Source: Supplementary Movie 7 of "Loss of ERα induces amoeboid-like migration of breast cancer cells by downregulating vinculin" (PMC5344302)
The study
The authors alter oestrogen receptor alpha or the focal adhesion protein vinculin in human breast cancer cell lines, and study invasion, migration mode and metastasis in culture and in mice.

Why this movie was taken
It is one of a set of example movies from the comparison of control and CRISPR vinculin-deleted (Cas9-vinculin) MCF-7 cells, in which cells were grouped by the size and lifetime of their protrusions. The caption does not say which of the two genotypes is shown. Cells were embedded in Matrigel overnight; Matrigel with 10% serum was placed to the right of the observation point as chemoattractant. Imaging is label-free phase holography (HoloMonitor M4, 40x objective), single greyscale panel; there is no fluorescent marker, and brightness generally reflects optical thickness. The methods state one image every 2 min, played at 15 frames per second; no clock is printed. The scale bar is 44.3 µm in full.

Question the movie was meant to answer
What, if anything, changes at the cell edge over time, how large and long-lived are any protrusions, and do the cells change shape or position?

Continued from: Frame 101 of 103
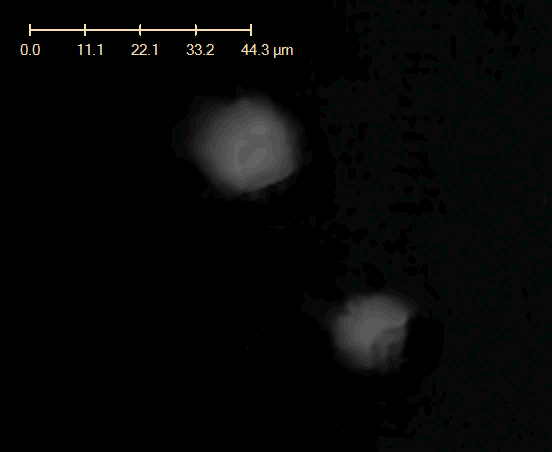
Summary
Two MCF-7 cells in Matrigel spent a nominal 204 min pushing out broad, thin lobes and taking them back without settling on a lasting front. Lobes drew on the body: the larger cell's dense part averaged about 14 µm wide with large lobes out and 16 µm when they were small. Its main lobe often turned to a neighbouring stretch of edge rather than a random one, as at 42–50 min. Such travel fits actin-driven lamellipodia, which circle the edge in other cells (PMC3914813); rounded, thicker lobes may be blebs. Nothing here labels actin or cortex.

The larger cell bulged away from serum at 58 min, reached its neighbour's edge at 78 min, and reversed between upper and lower sides at 118–134 min. It favoured a neighbour-facing flank around 140–164 min, was mostly compact until about 182 min apart from a brief lobe at 178 min, then reopened several sites. A last rear lobe at 202 min was gone at 204 min. The smaller cell made fainter lobes, with clear protrusion-led steps at about 162 and 192 min.

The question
The movie answers partly. Edges change strongly: the larger cell's lobes typically reach about 9 µm, the longest nearly 20 µm, and most last one to three images, some about 10 min (frames 10, 13, 30, 63, 79). They far exceed the study's bleb class, under about 2 µm. Size and lifetime could suit its unstable pseudopods too, but travel along the edge most resembles its unstable lamellipodium. Bodies alternate between round and elongated (30, 64, 101).

Bodies tend to follow their lobes, by about 1–2 µm per 2-min step on average, but most steps are undone. Between frames 1 and 103 the larger ends about 18 µm serumward and 21 µm upward, the smaller about 27 and 18 µm. Much of this is shared, including 8–9 µm serumward in the first step and 8–9 µm upward at frame 101, so drift contributes heavily and chemotaxis is not shown. Without genotype or a comparison cell, vinculin's effect cannot be judged.

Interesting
The lower serum-facing, neighbour-facing flank protruded most often, in about 29% of images against 7–20% elsewhere, reopening after closure (frames 74–82, 90, 93). This could be a local actin or cortical bias, or a cleared gel path. I am moderately sure of the recurrence and unsure of its cause; imaging F-actin, ezrin and labelled matrix together would separate these and test bleb against lamellipodium.

At frame 63 its dense contents moved about 8 µm within a nearly fixed outline, then largely returned. Internal flow, perhaps carrying the nucleus, may pass for migration. Confidence is moderate, from one episode; a nuclear label with a membrane marker, with or without myosin inhibition, would test it.

Both cells made steps that were soon reversed, sometimes with the lobe tip held. Grip on the matrix may be too brief for net movement. Confidence is low to moderate because of drift; embedded beads would measure gel slippage and traction, and paxillin imaging in known control and vinculin-deleted cells would show whether adhesions form and how long they last.

